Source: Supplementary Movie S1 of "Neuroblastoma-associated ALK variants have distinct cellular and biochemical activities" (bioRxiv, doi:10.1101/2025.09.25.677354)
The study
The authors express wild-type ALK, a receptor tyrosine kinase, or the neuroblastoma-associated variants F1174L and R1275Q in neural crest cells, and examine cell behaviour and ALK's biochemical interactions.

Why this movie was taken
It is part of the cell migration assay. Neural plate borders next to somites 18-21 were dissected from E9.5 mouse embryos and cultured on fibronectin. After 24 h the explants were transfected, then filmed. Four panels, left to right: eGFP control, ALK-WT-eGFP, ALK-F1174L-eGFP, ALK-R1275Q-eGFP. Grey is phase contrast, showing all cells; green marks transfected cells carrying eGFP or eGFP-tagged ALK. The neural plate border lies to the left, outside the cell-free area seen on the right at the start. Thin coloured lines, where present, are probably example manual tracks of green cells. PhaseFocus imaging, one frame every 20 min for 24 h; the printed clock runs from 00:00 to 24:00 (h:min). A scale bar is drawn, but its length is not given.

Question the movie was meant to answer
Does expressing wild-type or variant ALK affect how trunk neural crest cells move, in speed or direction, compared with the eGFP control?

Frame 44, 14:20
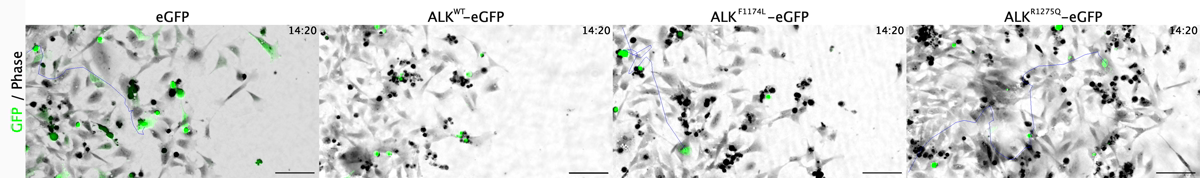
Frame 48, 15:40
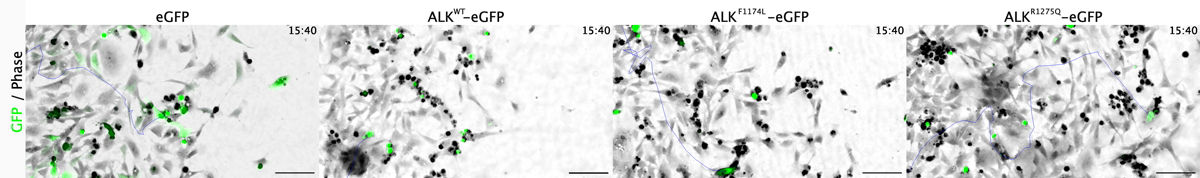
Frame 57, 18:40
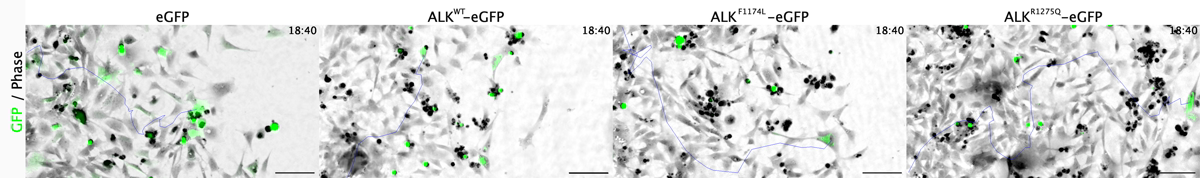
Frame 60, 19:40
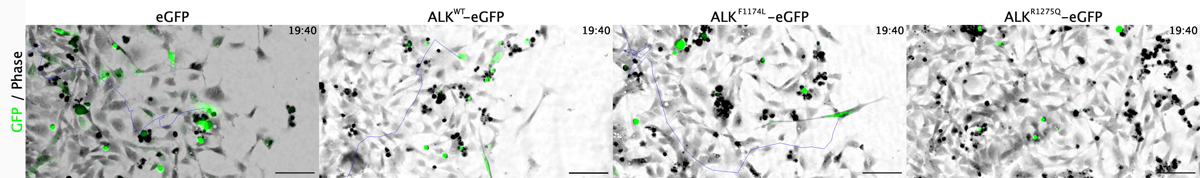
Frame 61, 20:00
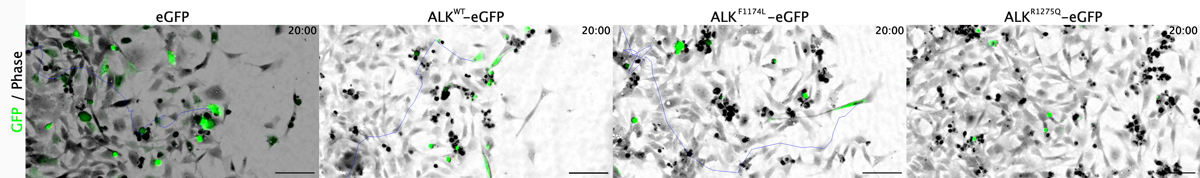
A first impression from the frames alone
A crawling eGFP crest cell picks up a particle that had sat still for over 11 hours and carries it for hours. Seen: a small dense particle holds one position from about 03:00 to 14:20, while a fainter speck nearby also stays fixed, so stage drift is negligible. At 15:00 the eGFP leader lies over the particle. From 15:40 the old site is empty, and a particle of similar size stays with the cell through 16:20, then sits beside it after it rounds up, to at least 18:40. The notes do not report this. Known: migrating neural crest cells can phagocytose dead cells and debris in zebrafish. Inference: the particle is stuck to or engulfed by the leader. If such pick-up is common, it would explain how dark bodies come to ride on crawling cells: motile crest cells collect them.

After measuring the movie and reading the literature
Crawling crest cell picks up debris it touches
In one mouse neural crest culture movie, a speck of debris that had lain still for 11 hours was pulled in and carried for about four hours by one glowing control cell, apparently stuck to its outside, and specks elsewhere in the movie also tended to move or vanish when a cell came near (18 of 25).

What cannot be settled here comes first: there is no 3D, no internalisation or death label, no inhibitor and no second movie of this assay. Stuck versus engulfed, particle identity and mechanism are therefore untested.

The reported event is real (1 particle, 1 cell). In the control culture, particle P drifts in freely, settles at 03:00, and stays within about one pixel (2.5 µm) until 14:20, while a fixed speck nearby rules out stage drift. At 14:40 the eGFP leader's lamella covers P. P moves about 11 µm towards the cell, against the cell's advance, and then leaves with it. It follows when the cell turns back, and stays beside it to about 18:40-19:00, unresolved in two frames.

A second particle, U, fixed from 02:00 to 13:00, was probably taken by the same cell at 13:20. Against this, the cell already had a dark spot of its own at 12:40-13:00, so U is probable only.

Is pick-up at contact general? My first, hand-seeded count was 11 of 11 losses near cells and none in 360 distant intervals. That was too clean, because it began after each speck had settled. A rerun scored by the tracker gives 25 specks: 18 lost with a cell within 15 px and 7 without. Per interval this is 18 of 92 against 7 of 331 (p=4e-8, intervals not independent). Of the 7, three are detection dropouts, one is P's own free move, and three are unexplained. So contact strongly raises the chance of removal, in all four panels (only one R1275Q speck), but debris can leave by itself, and 'lost' near a cell can mean hidden. Carriage itself was followed only for P and probably U.

In 6 of 8 rounded frames P is a bump outside the cell body. External sticking is the better reading for P; engulfment stays possible. The carrier loses 86% of its green at 19:00, which suggests rupture, so later carriage is not by a healthy crawling cell.

The wider idea, that dark bodies riding on crawling cells were collected this way, is not shown; at most, one body in the R1275Q panel is taken by a cell already bearing a cluster.

I found no mention in the source passages and legends read; Fig. 2E shows clusters unannotated in all panels. The nearest paper opened, on disc cells ingesting beads, and zebrafish crest phagocytosis (from memory, unavailable) make this a new case of a known kind, of modest interest.

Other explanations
1. P floated off and an unrelated granule appeared (about 3%). For: P did move freely before 03:00, and specks can leave without cells. Against: P is visible in every frame 44-51 along one path, starting with movement to the cell.
2. Completed engulfment: P about 20%, U about 50%. For: 2D images cannot exclude a particle in a bleb; U stays within the green outline. Against for P: separate bump in 6 of 8 rounded frames.
3. Passive pushing without binding (about 5%). Against: P moved towards the advancing cell and followed its reversal in frames 49-51.
4. U is the leader's own granule (about 20%). For: the cell had a dark spot before contact, frames 39-40. Against: U's site empties exactly at contact and the spot at frame 41 is 4.5 px from it, on the leading side.
5. Drift, focus or display scaling: excluded for position by S.
6. ALK or eGFP effect: not tested; too few specks per panel.

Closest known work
Nearest opened: PMC2575634 (keyword passages). Same: non-professional phagocytes in monolayer take up latex beads and apoptotic cells. Differs: bovine disc cells, ingestion counts, no carriage by migrating cells. Left as new: one mouse trunk neural crest cell collecting long-static debris from the substrate while migrating, with rearward pull and apparently external carriage.
Conceptually nearest but NOT opened: Zhu et al. 2019 (Cell), zebrafish migratory neural crest cells phagocytose dead cells and debris; recalled from memory, guessed id PMC6754278 unavailable, not returned by searches. It makes the behaviour a known kind.
PMC5712531 (abstract only): non-professional phagocytes can engulf apoptotic cells. PMC2535565 (abstract only): retrograde actin flow at the leading edge. Phagokinetic gold-particle tracks (Albrecht-Buehler, 1977): from memory, not found.

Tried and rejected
Hand-seeded 11 of 11 / 0 of 360 association: replaced by the tracker-scored test because settling moves had been left out and loss frames chosen partly by eye. First fixed-threshold score: noisy near cells. 'No dark spot in the leader before U': wrong, one is visible at frames 39-40. F657 dropped: inside a confluent layer. T (under the clock) and F845 (busy region) were weak members of the earlier set; F854 (frames 38-39) and F845 (37-49) survived near passes. Construct comparison: too few specks.

